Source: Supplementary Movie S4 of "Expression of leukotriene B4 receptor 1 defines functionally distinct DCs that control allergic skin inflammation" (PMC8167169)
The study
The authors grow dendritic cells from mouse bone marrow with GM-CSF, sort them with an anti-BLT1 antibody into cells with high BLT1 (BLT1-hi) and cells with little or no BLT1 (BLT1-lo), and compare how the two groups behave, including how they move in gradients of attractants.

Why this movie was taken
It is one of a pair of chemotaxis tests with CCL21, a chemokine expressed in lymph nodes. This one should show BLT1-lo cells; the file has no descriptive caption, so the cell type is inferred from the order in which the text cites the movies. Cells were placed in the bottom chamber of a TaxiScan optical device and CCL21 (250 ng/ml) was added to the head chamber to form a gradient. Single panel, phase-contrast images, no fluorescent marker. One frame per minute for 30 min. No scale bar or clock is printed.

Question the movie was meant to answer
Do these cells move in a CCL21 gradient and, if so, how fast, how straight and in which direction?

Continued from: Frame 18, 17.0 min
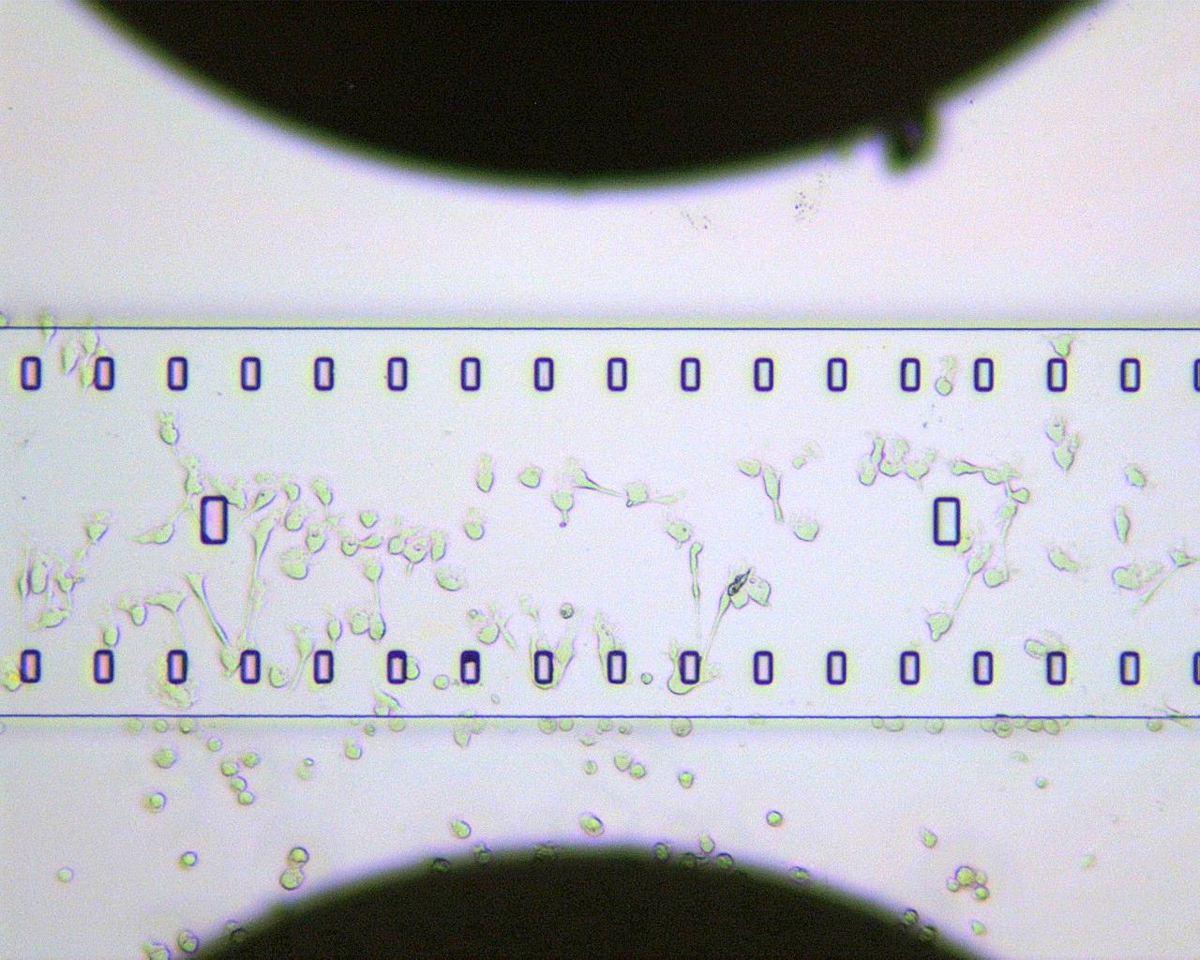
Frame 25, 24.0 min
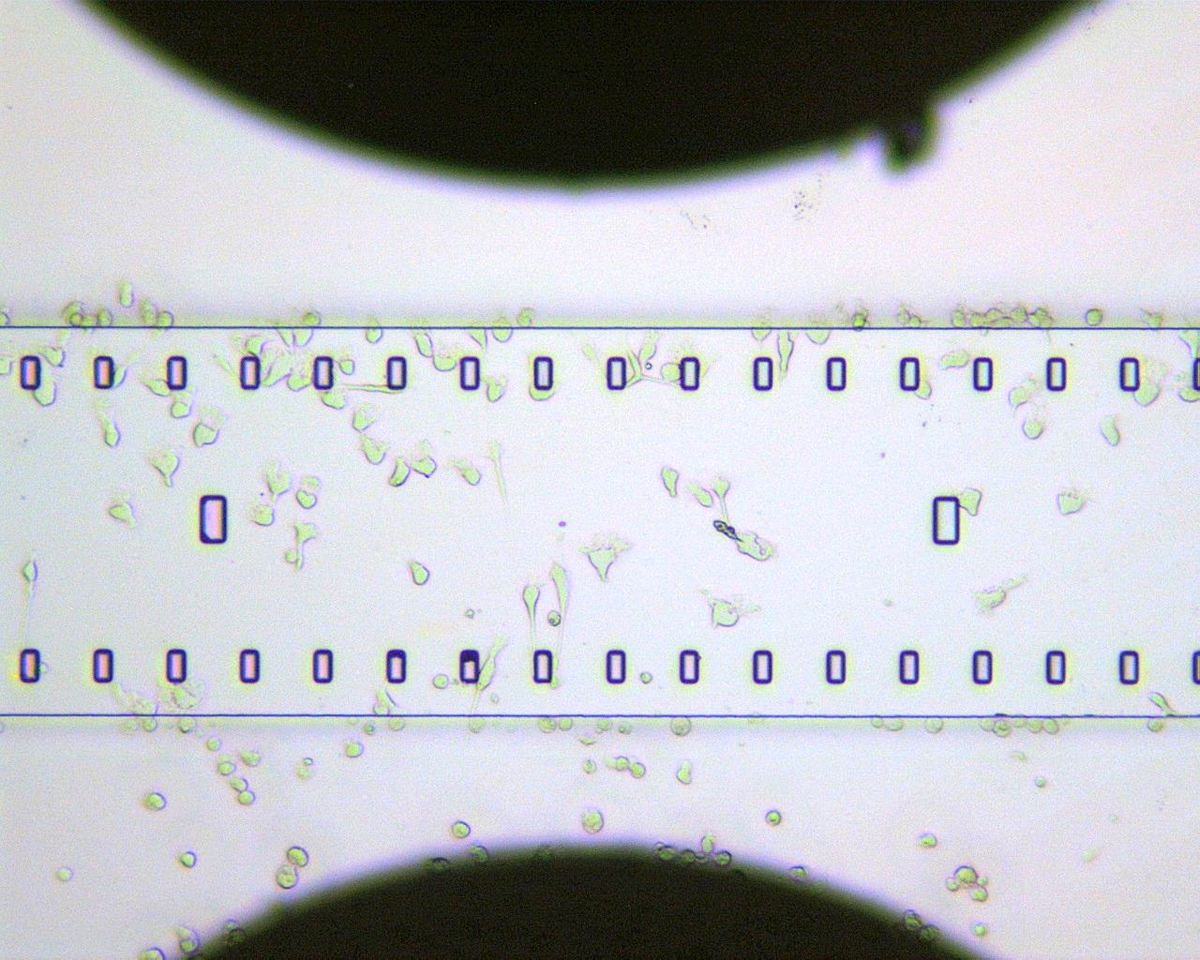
The dendritic cells have turned from crossing the terrace to arriving: most now lie in its CCL21-side half, and many have gathered along the exit edge. Cells approaching the far pillar row kept advancing roughly 6–8% of the terrace width per minute, much like the main group earlier, so polarity persists through most of the crossing.

At the edge, many cells round up into a row instead of fanning into the source chamber. Leaving the shallow space probably costs them confinement and traction; a flatter gradient or CCR7 desensitisation at high CCL21 could also halt them.

Stragglers vary. One cell that had wrapped an entrance pillar detached behind a broad ruffled front, another crept forward at about 2% per minute and put out a sideways process, and a widely spread cell ruffles beside an entrance pillar without leaving, so protrusion alone does not make a cell travel. Cells on a dark particle barely shifted it until a strand running back to an entrance pillar let go; they then hauled it about 14% of the width in four minutes, consistent with traction working against a load.

Most round cells in the loading chamber remain put, but one that had sat still since the start has moved to the edge and into the terrace. Some of the inactive fraction was therefore slow to start, not unable to move.

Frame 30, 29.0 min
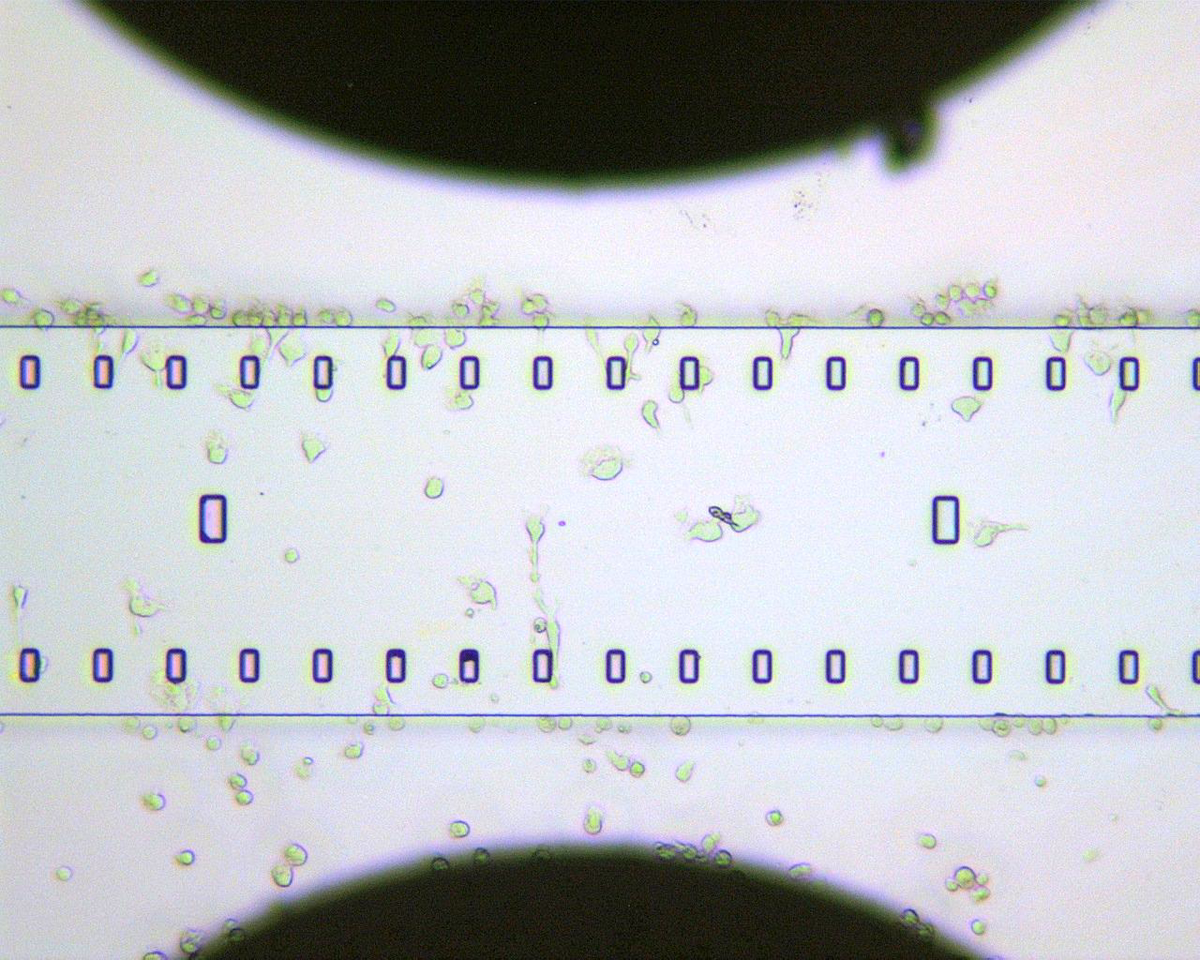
The dendritic cells have nearly completed their crossing: the mid-terrace group has moved into the exit zone, leaving only stragglers. Several stragglers in open space advanced about 4–5% of the terrace width per minute, so they remain polarised toward CCL21 without a crowd behind them. More cells round up and cluster just beyond the exit, nearly all within about an eighth of a terrace width of it, still without spreading into the source chamber.

Rear release still limits some cells. One pulled free near an entrance pillar, lost its tail and spread a ruffled front. Another left its pillar anchor and trails a beaded tail whose end nearly meets a process from a neighbour; whether the two are joined is unclear. That neighbour's body has slipped back toward its own anchor, as has a second cell on a long strand, so tethers can also pull cells backward.

At the dark particle, the forward cell appears to have broken away and a follower taken its place, while the particle has nearly stalled. The cell with the sideways process advanced about 3% per minute, then slowed and reached sideways again.

Late starters keep coming. The round cell that entered last is now well inside, and a second long-still one has elongated and crawled to the entry edge. They began alone and outside the thin space, so crowding and confinement did not start them; CCR7 guidance remains an inference.

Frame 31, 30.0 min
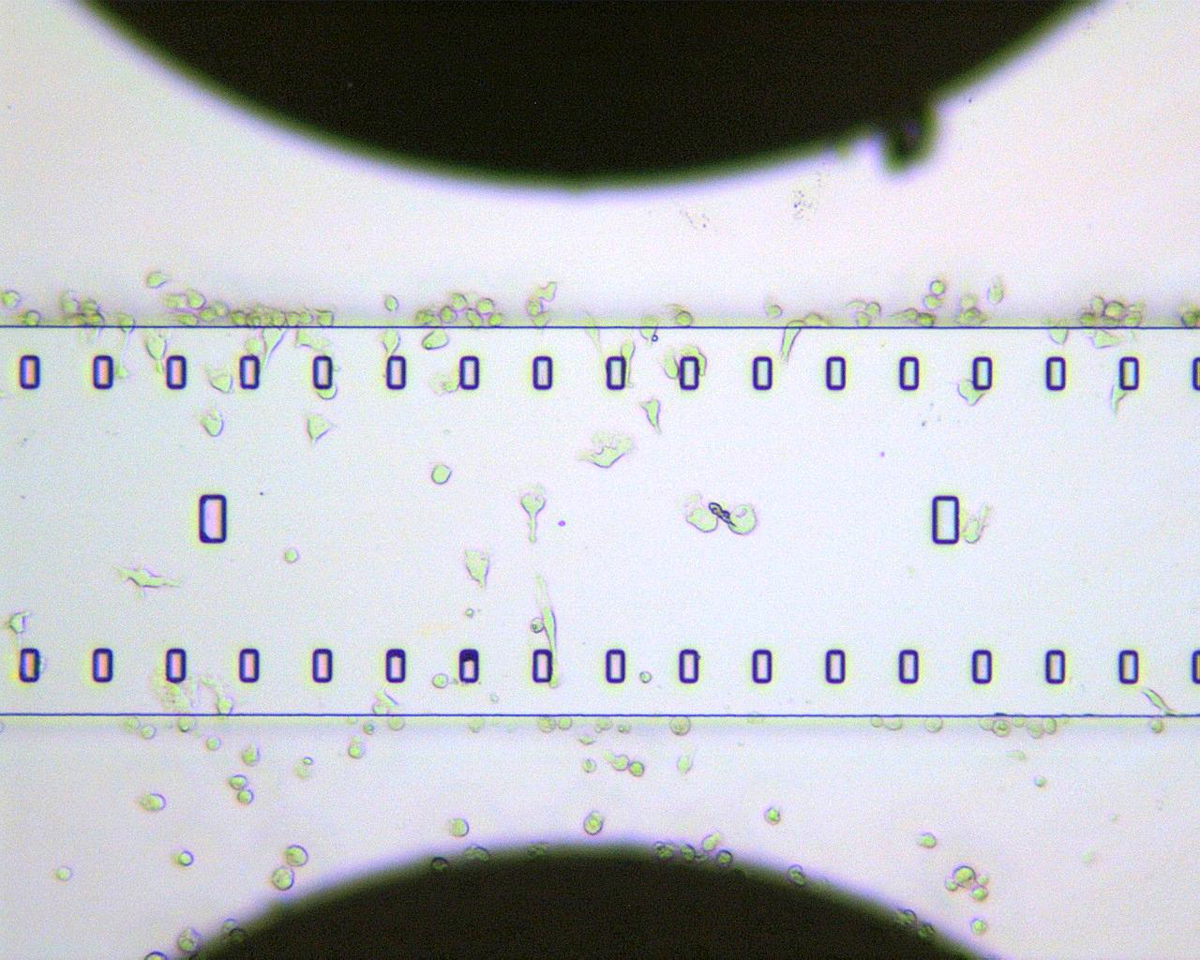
The dendritic cells end the test still polarised, and rear release again sets who can advance. The cell with the beaded tail moved forward about 6–7% of the terrace width and shortened that tail to a stub, while its neighbour stays anchored at the entrance pillar and extends a longer pale process toward CCL21. A wide gap now separates them. The leader probably retracted its own tail by myosin contraction; if a strand did join the two cells, it has parted.

Other stragglers advanced 3–6%, one behind a broad ruffled front; if the terrace is the usual 260 µm (PMC5374612), that is roughly 8–16 µm per minute. Progress can still fail: one cell lies stretched across the gradient, and another recoiled about 7% toward the entrance pillar that holds its tail, probably because its front lost grip while the rear held. The pair at the dark particle barely moves.

A few more cells have crossed the exit and rounded up beyond it. The second late starter from the loading chamber has now pulled its body into the terrace behind a forward process, although most round cells there have not moved. Most entrants therefore travelled persistently toward CCL21, consistent with CCR7 guidance. Comparison with BLT1-hi cells and a no-gradient control is still needed.

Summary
Dendritic cells that sense CCL21, presumably through CCR7 and Gi signalling, can build actin at the side facing more chemokine while myosin pulls in the rear. At 0 min most cells were round and crowded outside the shallow terrace. By 1–3 min, cells along the entry edge pushed thin, ruffled sheets into it. By 9 min, sheets had become tapered bodies and the pile was thinning. In the kymograph, the pile drains by about 10 min, and successive tracks run only toward the source.

By 13 min the front had loosened into separate cells with spiky fronts and trailing tails. The first reached the exit edge by 17 min. By 24 min most entrants lay in the source-side half, and by 30 min many had rounded up beyond the exit. Tethered stragglers advanced when their rears released and sometimes recoiled when they did not. Most round cells in the loading chamber never left it, but at least two that had sat still for about 20 min or more started late and crawled in.

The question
The movie answers partly. The cells clearly move toward CCL21 (9, 13, 17, 24 and 30 min). Followed free cells advanced about 4.5–8% of the terrace width per minute and two leaders 9–10%, or roughly 12–20 and 24–26 µm/min if the terrace is the usual 260 µm (PMC5374612); stragglers made 2–3%. Over 4–8 min runs, the free cells' net displacement was at least 95% of path length, nearly all of it toward the source. These are a handful of hand-followed cells sampled each minute, so they overstate the population and miss short detours. Still round cells argue against flow, and lone leaders and lone late starters against crowding alone. In the companion movie S3, filmed in the same kind of device for the same time, few cells cross and most stay near the entrance, so the chamber alone does not drive a mass crossing. That movie also lacks a caption, starts with fewer cells and has a gradient, so it hints at a difference between the populations without proving one. Mature dendritic cells also move spontaneously in confined channels, and in gels move randomly without CCL21 but directionally with it (PMC6474329). Without a no-gradient control, directed sensing here remains an inference, as does the cells' BLT1-lo identity.

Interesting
1. Arriving cells round up just beyond the exit (24–30 min), nearly all within about an eighth of a terrace width. They may lose confinement and traction, meet a flatter gradient, or desensitise CCR7. The stopping is clear; the cause is not. Late starters crawl in the loading chamber outside the terrace, so loss of confinement may not be enough. Uniform CCL21, a reversed gradient, or a roof extended over the source side would separate these.

2. Rear release seems to limit some cells. Bodies stretch from pillars or neighbours by long strands and advance after these detach (17, 29 and 30 min); cells on a dark particle moved it only after a strand to a pillar let go (about 20 min); and a cell still tethered recoiled (29–30 min). Confidence is moderate that tethers slow them. Imaging every few seconds with membrane and myosin reporters, plus ROCK or integrin inhibitors, would test it.

3. Responsiveness is uneven in time as well as between cells. Many round cells stay still for 30 min, one cell ruffles in place near an entrance pillar, and two long-still round cells enter late (from about 20 and 26 min). The inactive cells may be immature, CCR7-low, dying, or waiting for the gradient to reach them, although a round cell on the terrace also stays put. The heterogeneity is clear; the reason is a guess. CCR7 and viability staining during the assay, followed by a different attractant, could distinguish receptor loss from immobility.

